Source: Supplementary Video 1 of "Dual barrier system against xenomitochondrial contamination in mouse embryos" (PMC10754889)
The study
The authors make mouse embryos that carry bovine mitochondria (called mtB-M embryos) and test how foreign mitochondria affect mouse development.

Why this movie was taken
It illustrates the method for making mtB-M embryos. IVF bovine embryos were centrifuged beforehand (10,000 × g, 15 min, with cytochalasin B) to give a mitochondria-enriched region. The methods describe a glass knife for cutting the zona pellucida (outer coat), a glass pipette for taking up bovine material together with inactivated Japan hemagglutinating virus solution (used for cell fusion), and a mouse (ICR strain) embryo whose zona is also cut. Filmed on an inverted microscope with micromanipulators; transmitted light, no fluorescent marker. Single panel, with explanatory text printed in some frames. Scale bar 40 µm. Frame interval and elapsed time are not stated; many frames are repeats, and the movie may be edited. That the first embryo shown is bovine and the last is mouse is inferred from the methods, not labelled in the two frames seen.

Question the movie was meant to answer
How are the embryos and tools handled at each step, and what happens to the shape and position of the embryos and the transferred material?

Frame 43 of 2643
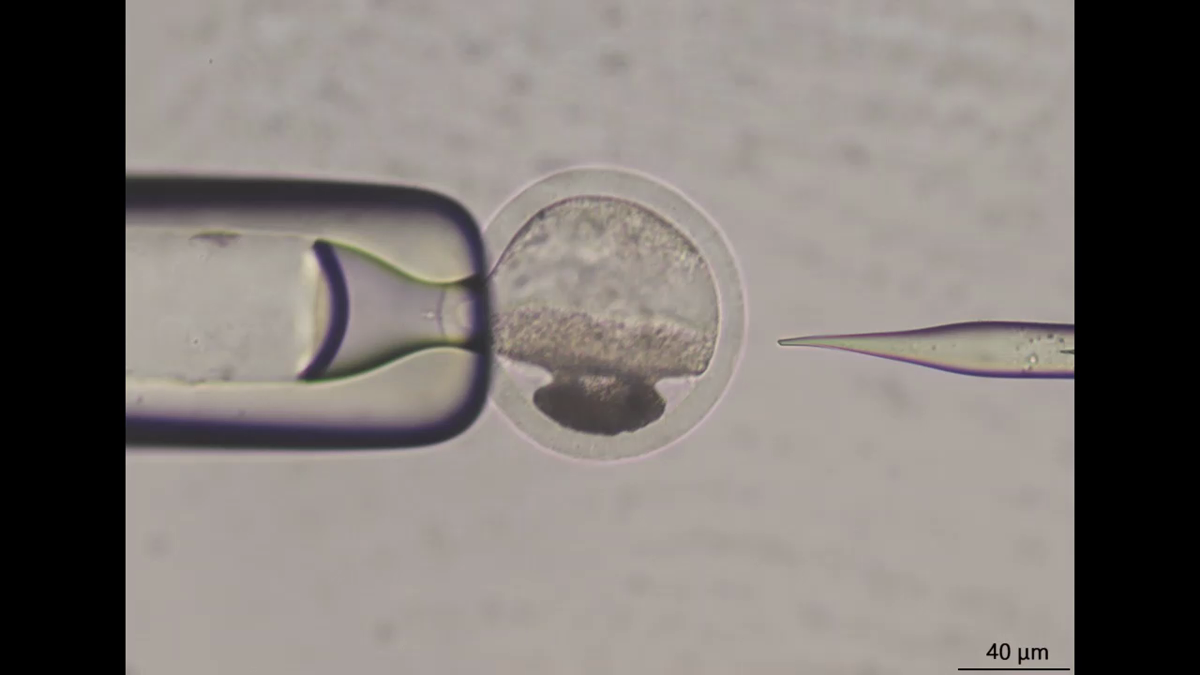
This is a one-cell-like embryo inside its zona pellucida, the glycoprotein coat that keeps the cell enclosed and normally restricts contact and fusion with other cells. It is probably the bovine donor: cow eggs carry abundant dark lipid droplets, whereas mouse eggs are comparatively clear. By the scale bar, however, the coat spans only about 105 µm, small for a bovine embryo, so the identity or the scale needs caution.

An egg normally keeps its organelles dispersed on a cytoskeleton and passes mitochondria, with their own DNA, to every descendant cell. The experiment will place bovine mitochondria in a mouse embryo and ask whether development tolerates them.

Centrifugation has already sorted this cytoplasm by density. A dark, probably lipid-rich cap bulges from the cell through a broad neck, next to a granular band and then a paler, mottled zone. Cytochalasin B, which blocks actin polymerization, probably softened the cortex enough for that bulge to form without rupture. Mitochondria are too small to identify here, so the layer enriched in them cannot be assigned from contrast alone.

The zona still looks intact; suction from the holding pipette steadies the embryo while the pointed tool, probably the glass knife, waits clear of it.

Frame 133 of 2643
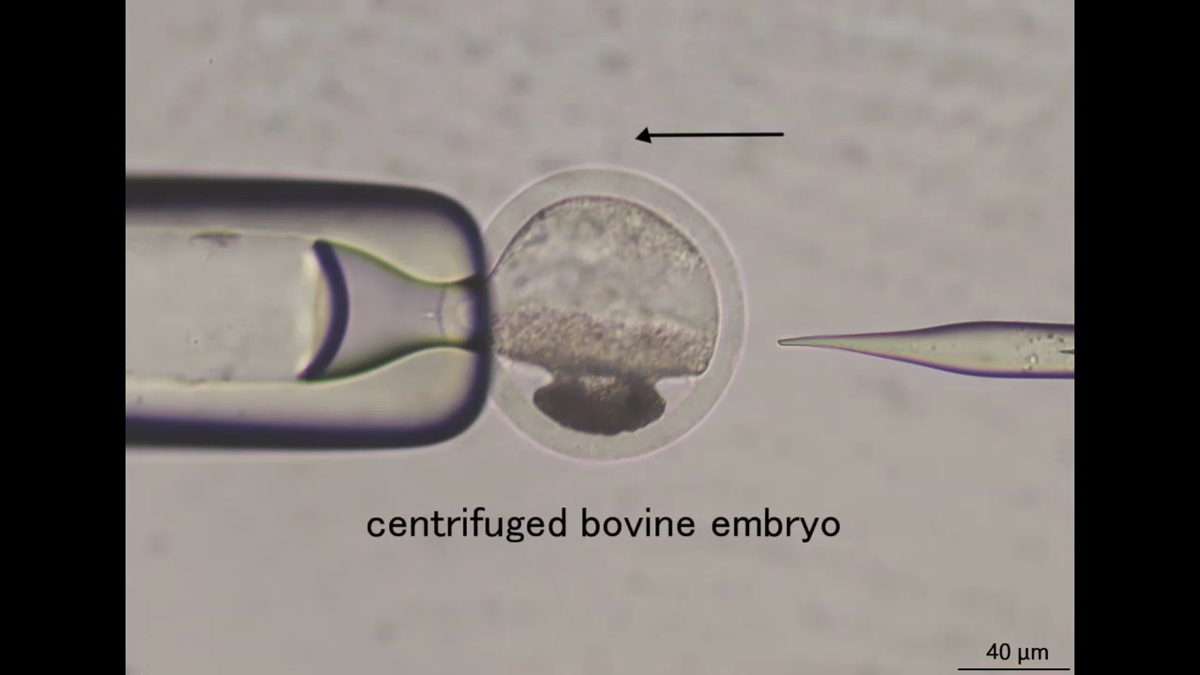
The embryo did not visibly change: its cytoplasmic layers, the necked lipid-rich cap and the intact zona are identical throughout. This is probably a held image for the captions, so it cannot tell us how stable the layering is once centrifugation ends.

The printed label now names this as the centrifuged bovine embryo, which settles the earlier doubt about the donor and fits its dark, lipid-laden cap. Bovine zonae are usually about 150 µm or more across, so the 105 µm read from the scale bar makes the calibration suspect, and sizes here should be treated as relative.

The arrow is a still unlabelled part of the captions, so it says nothing yet about the cell. The zona is still the barrier between the donor's sorted cytoplasm and the outside, and nothing has yet touched it from the tool side.

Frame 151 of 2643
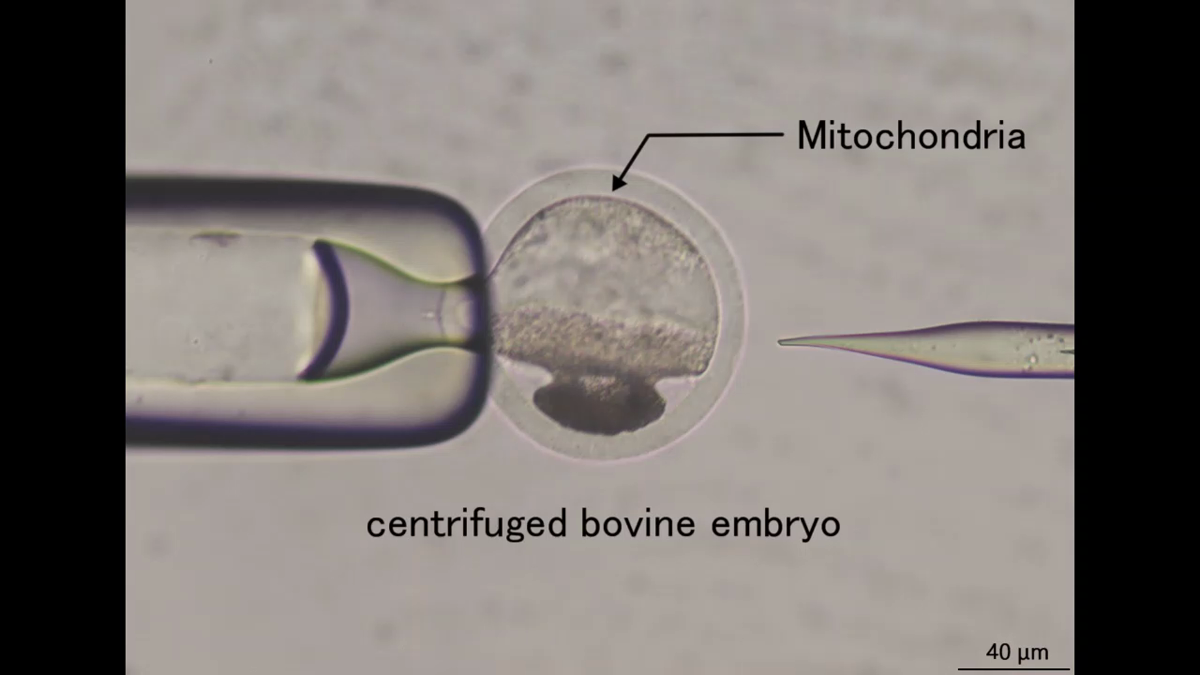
The donor's mitochondria have been driven to the cell pole opposite the lipid cap, according to the label, whose pointer now ends at that edge. This fits density sorting: lipid droplets are lighter than cytosol and float toward the rotor axis, while mitochondria, packed with protein, are denser and sediment the other way. In an earlier version of this method, the mitochondrial protein cytochrome c also stained intensely on one side of centrifuged bovine embryos [PMC4586891]. A finely granular fringe under the membrane at the labelled pole, continuing along one flank, is probably the enriched layer. With no mitochondrial marker here, the label is the movie's only evidence, and the region need not be pure or hold all the mitochondria. The granular band beside the lipid probably contains other organelles or leftover droplets.

This separation lets a small piece of cytoplasm carry many mitochondria with little lipid.

The embryo itself did not visibly change: its layers and zona look the same, and the tool has not moved.

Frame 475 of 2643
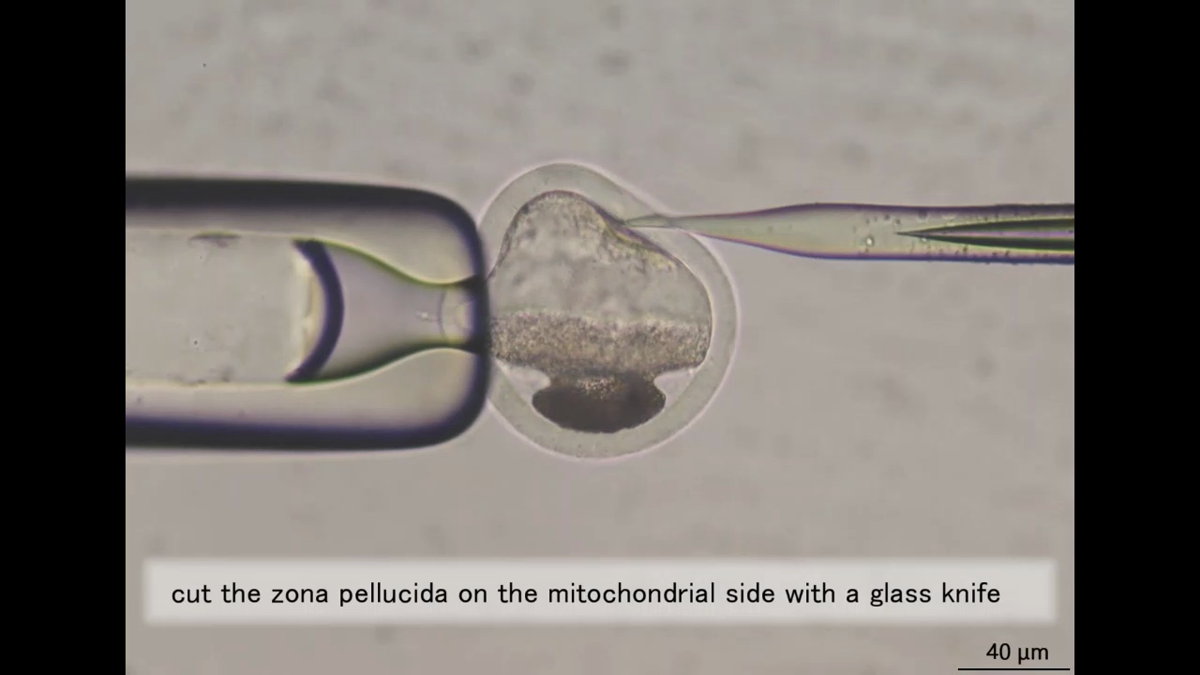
The donor's zona pellucida is now yielding under the glass knife at its mitochondria-rich side, and the cell beneath yields with it. The coat flattens and dips inward around the tip, and the cell surface folds into a smooth dent, pushing up a rounded shoulder of mitochondrial cytoplasm on the pipette side. The tip lies across the zona's thickness and reaches the cell edge, but this view cannot show whether it has pierced the coat or only pressed it in. No cytoplasm leaks out, so the plasma membrane is probably intact, its cortex perhaps still softened by cytochalasin B.

The granular band and lipid cap barely move, so the strain stays local and the layers do not visibly mix. Cutting here should give access to mitochondria while leaving the lipid behind.

The authors' brief shading marked a crescent-shaped cap as mitochondrial, deeper than the thin fringe I proposed; it is their annotation, not a measured signal.

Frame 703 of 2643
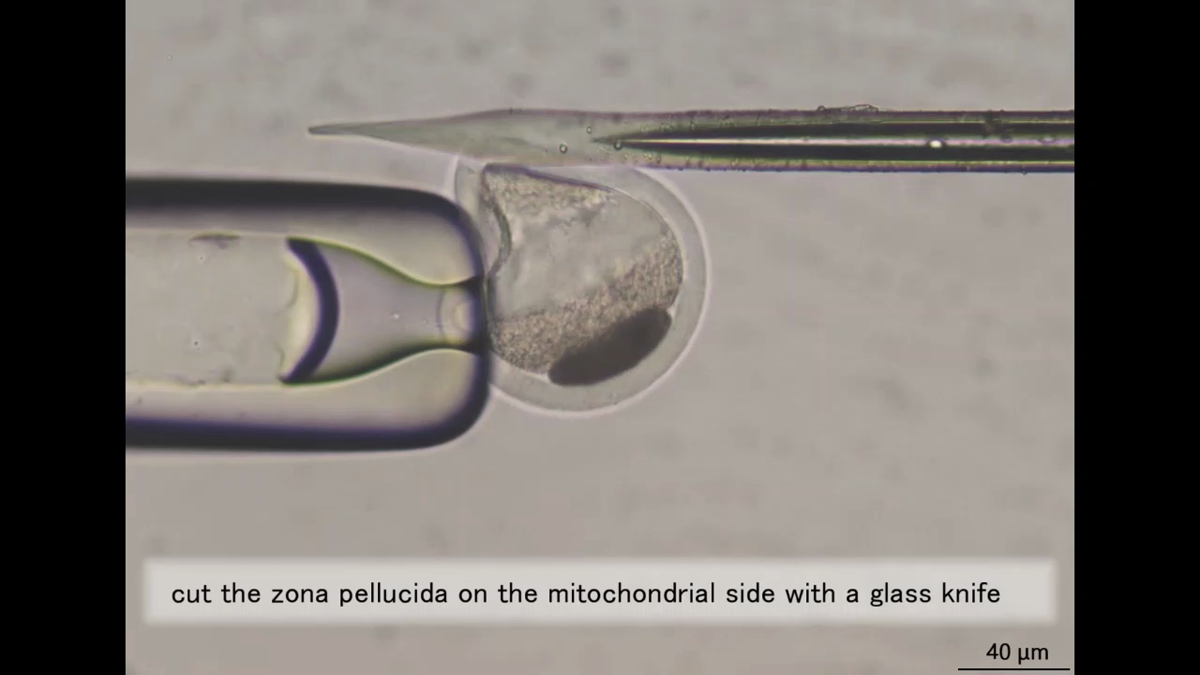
The donor's zona is probably being slit along its mitochondria-rich side. The knife advances until its tip emerges beyond the pipette side with an arch of zona draped over the blade, so it seems threaded through the coat and the space around the cell. Near the end that arch drops off the blade abruptly, leaving the coat's edge beneath the shaft. The blade has probably cut outward through the bridge of zona, although slipping free or an edit could look the same, and no open slit can be resolved.

The whole embryo turns, tilting its layers together. The cell flattens beneath the knife, draws into a sharp corner and pulls inward near the holding pipette, so its membrane deforms separately from the coat. Granular, probably mitochondrial cytoplasm follows that corner, so the strain is no longer local. The lipid cap loses its neck and spreads flush against the cell, probably pressed by the zona, although rotation could also hide the neck.

No cytoplasm visibly escapes and the layers remain distinct, suggesting a deformable but intact cell whose sorted cytoplasm resists rapid mixing.

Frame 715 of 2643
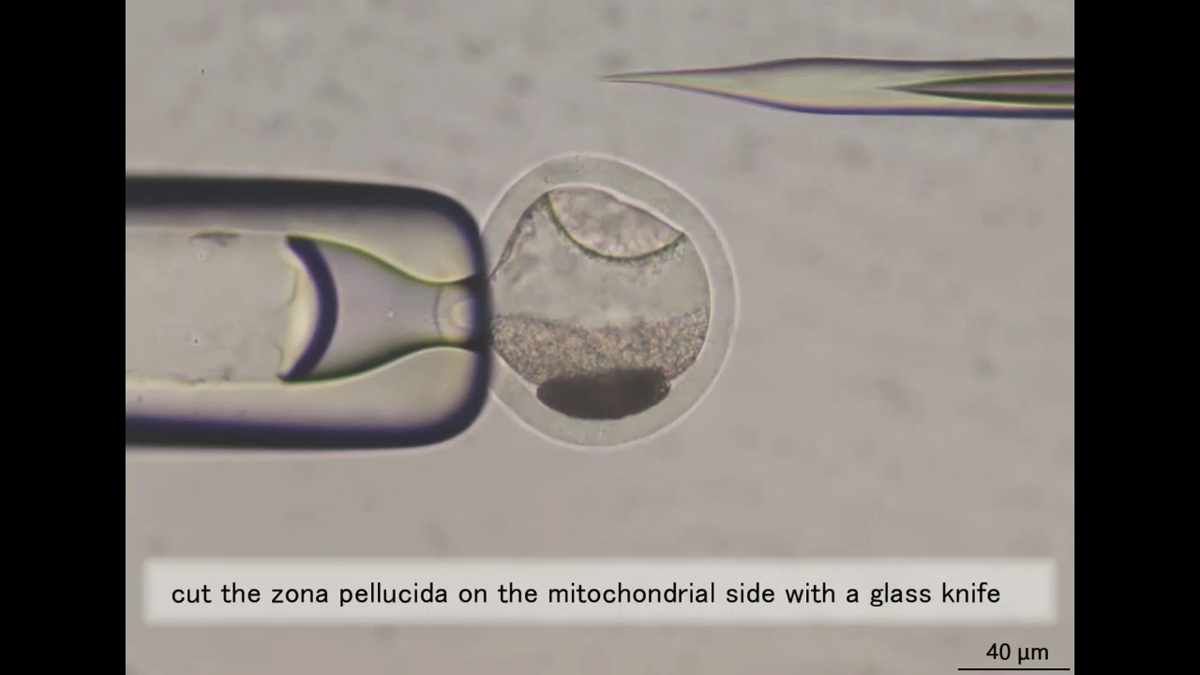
The donor's zona has sprung back to a rounded profile now that the knife has withdrawn, as expected of an elastic glycoprotein coat. The outline looks continuous, with only a slanted flattening on the mitochondria-rich side. Any slit has probably closed or lies out of this plane, so the cut itself is still not visible.

The cell has recovered less fully. A sharply edged, bowl-shaped hollow now occupies the mitochondrial pole, and a granular fringe like the earlier submembrane layer lines its inner side. This is probably a dent in the cell surface left by the blade, with cytoplasm in front or behind giving the mottled look, although a pinched-off pocket is possible. One flank stays straight toward the holding pipette. Actin disruption may be slowing cortical rebound.

The layers have rotated back level without visible mixing or leakage. The lipid cap remains broad and neckless in this view, favouring real reshaping over a rotation effect. The abrupt change may include an edit, so recovery speed cannot be judged.

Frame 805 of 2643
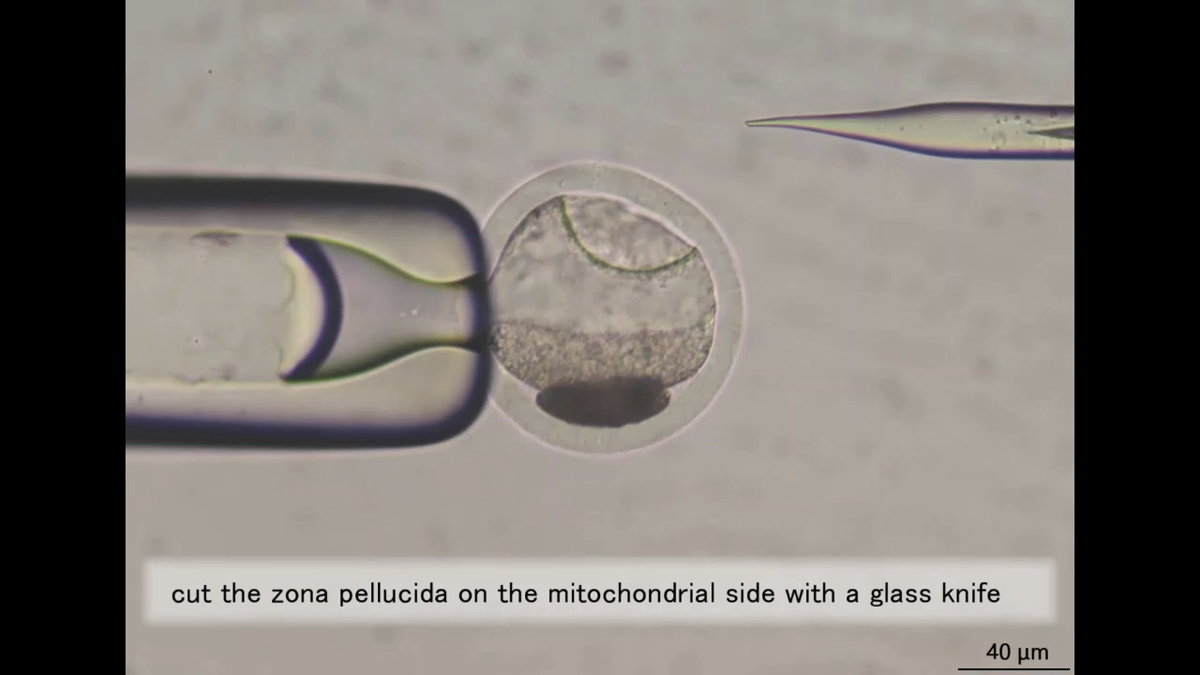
The donor cell is partly regaining its shape, and this seems to follow a release of suction rather than slow repair. The small rounded bulge in the holding pipette's mouth, probably zona drawn in by suction, disappears late in the interval. At about that time, the flank that ran straight toward the pipette rounds out and the embryo shifts slightly away. My earlier idea that slow cortical rebound kept that flank straight is therefore weakened: the held zona was probably pulling on or confining the cell there.

The bowl-shaped hollow at the mitochondrial pole behaves differently. It keeps its sharp edge and granular fringe with no tool touching it, so it is a lasting deformation. A cortex weakened by cytochalasin B could explain this, but a pinched-off pocket remains possible.

The sorted layers stay distinct and nothing leaks, consistent with an intact membrane. The zona's outline remains continuous, so the slit is still unseen.

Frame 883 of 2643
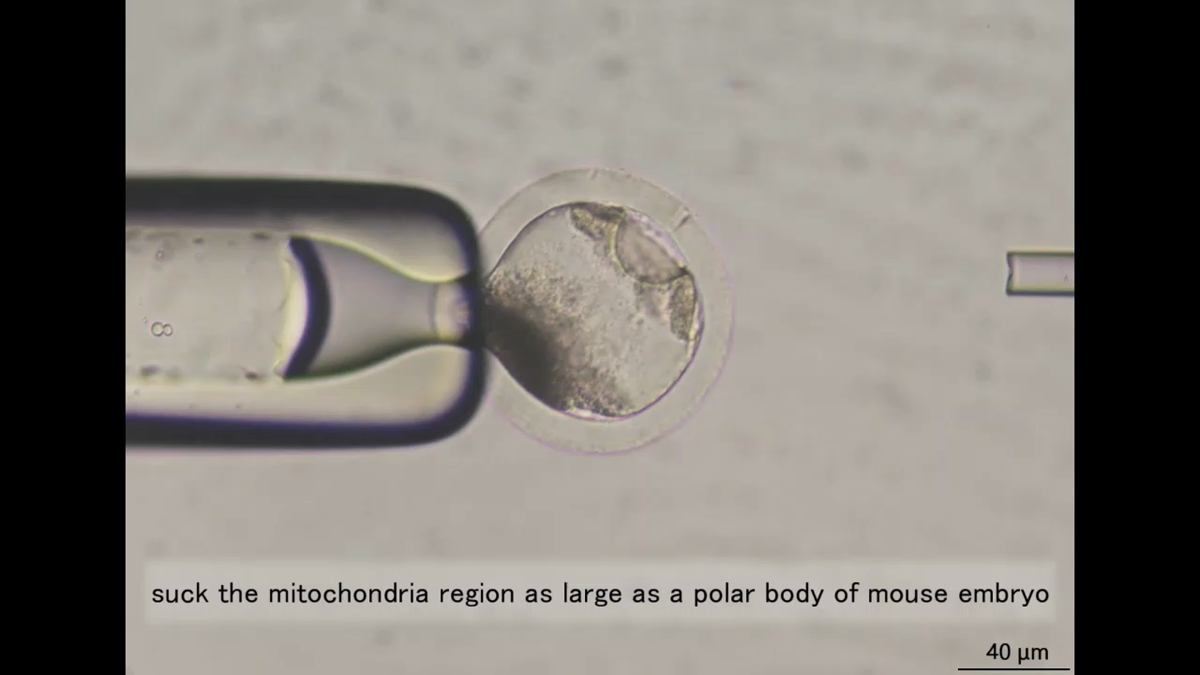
The donor is now ready to give up its mitochondria, and its zona at last shows a probable cut: a short dark line crosses the coat's full thickness on the side facing away from the holding pipette. Beneath it a clear, rounded body with a sharp inner edge lies between two granular clumps. It closely resembles the bowl-shaped hollow the knife left in the previous scene, and it lies right under the slit, so it is probably the same kind of dent in the cell surface; a polar body or a pinched-off pocket remains possible. The clumps are probably mitochondria-rich cytoplasm pushed to either side, though none is labelled.

The fade marks an edit, so this may be a later time or another embryo. The dark, probably lipid-rich material no longer forms a sharp cap; it grades into scattered granules near the holding pipette. In the same cell this would mean partial remixing, but a differently stratified donor fits equally well.

A blunt pipette waits opposite, and nothing has been aspirated yet. The label asks for a piece the size of a mouse polar body, probably small enough to sit under the recipient's zona while limiting the bovine cytoplasm added. If drawn out in its own membrane, it could later fuse with the mouse cell.

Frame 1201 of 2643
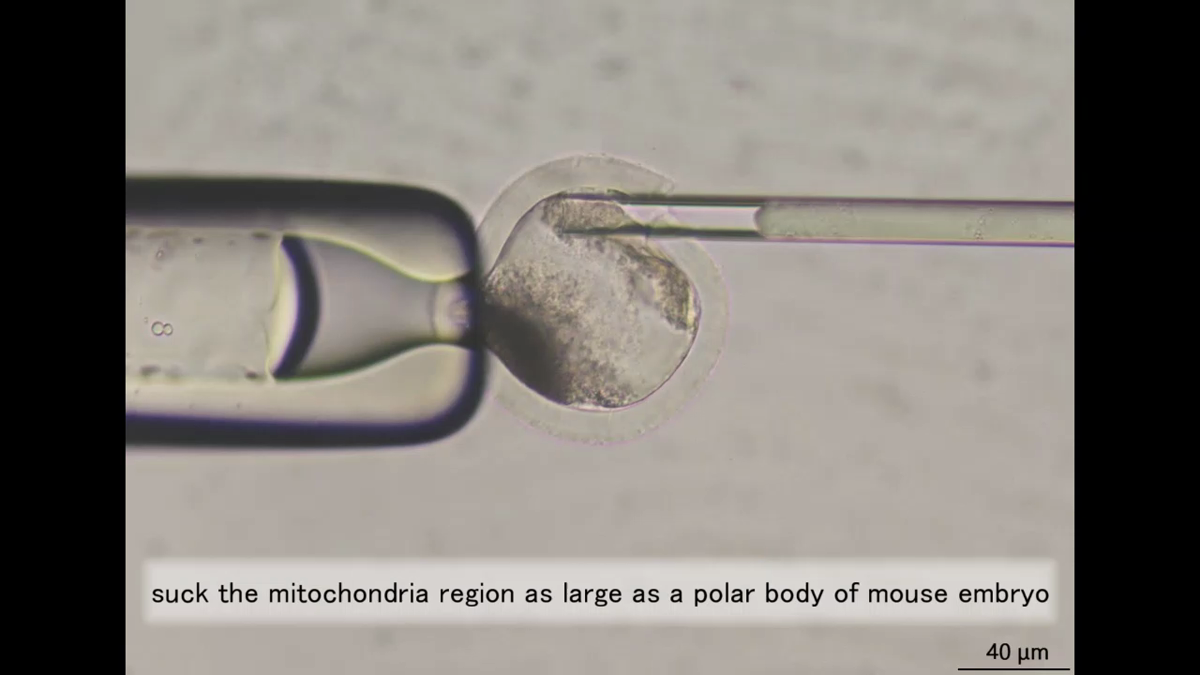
The donor is giving up part of its mitochondria-rich cytoplasm through an opening that is now proven. The zona dents under the blunt pipette, springs back and dents again, then parts at the dark line and leaves a free cut edge beside the glass, confirming that line as a full-thickness slit.

Pressing on the coat squeezes the clear hollow almost out of view, so the two granular clumps look like one band. The hollow reopens with its sharp edge once the pipette slips through the slit, and the tip can rest within its outline without anything bursting. This favours a soft dent in the cell surface, open to the space under the zona, over a polar body or sealed pocket, with the clumps as one mitochondrial layer pushed aside.

The pipette then slides toward the clump nearer the holding pipette. Granular cytoplasm fills its mouth while the fluid boundary inside retreats from the tip, which indicates suction rather than simple overlap. The plug still meets the donor cell, so it has not yet been severed. With no visible leakage, the membrane is probably stretching inward around it, perhaps helped by cytochalasin-softened actin. The dark, probably lipid-rich region stays at the opposite pole, so sampling remains selective.

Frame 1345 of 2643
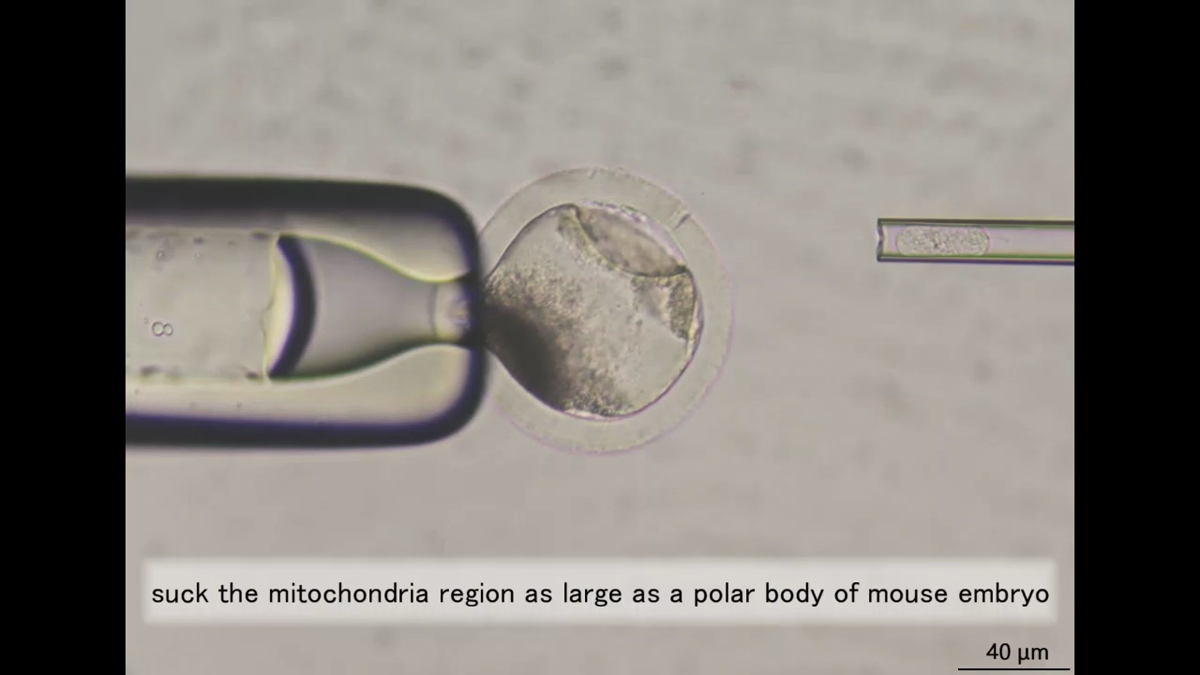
The donor has now lost a piece of its mitochondria-rich pole. Suction first draws the granular plug deeper into the pipette, its leading end pinching into a small rounded bleb, and then holds it; on withdrawal the plug comes away with no visible strand back to the cell. The separation itself is blurred by the fast movement. The piece then keeps a compact sausage shape with smooth, rounded ends and no bleb, so it is probably sealed in its own membrane as a nucleus-free cytoplast, and a membrane is what virus-mediated fusion will need. Its mitochondrial content and lack of a nucleus are not shown directly.

The donor also stays closed: nothing leaks, and its opposite dark, probably lipid-rich region does not move. The hollow beneath the slit returns but is now wider toward the holding side, where the sampled clump lay, and only a thinner granular layer remains there, while the clump on the other side is still thick. Removal was therefore partial, and the widening probably marks the space vacated. The zona springs back and narrows its slit to a short line.

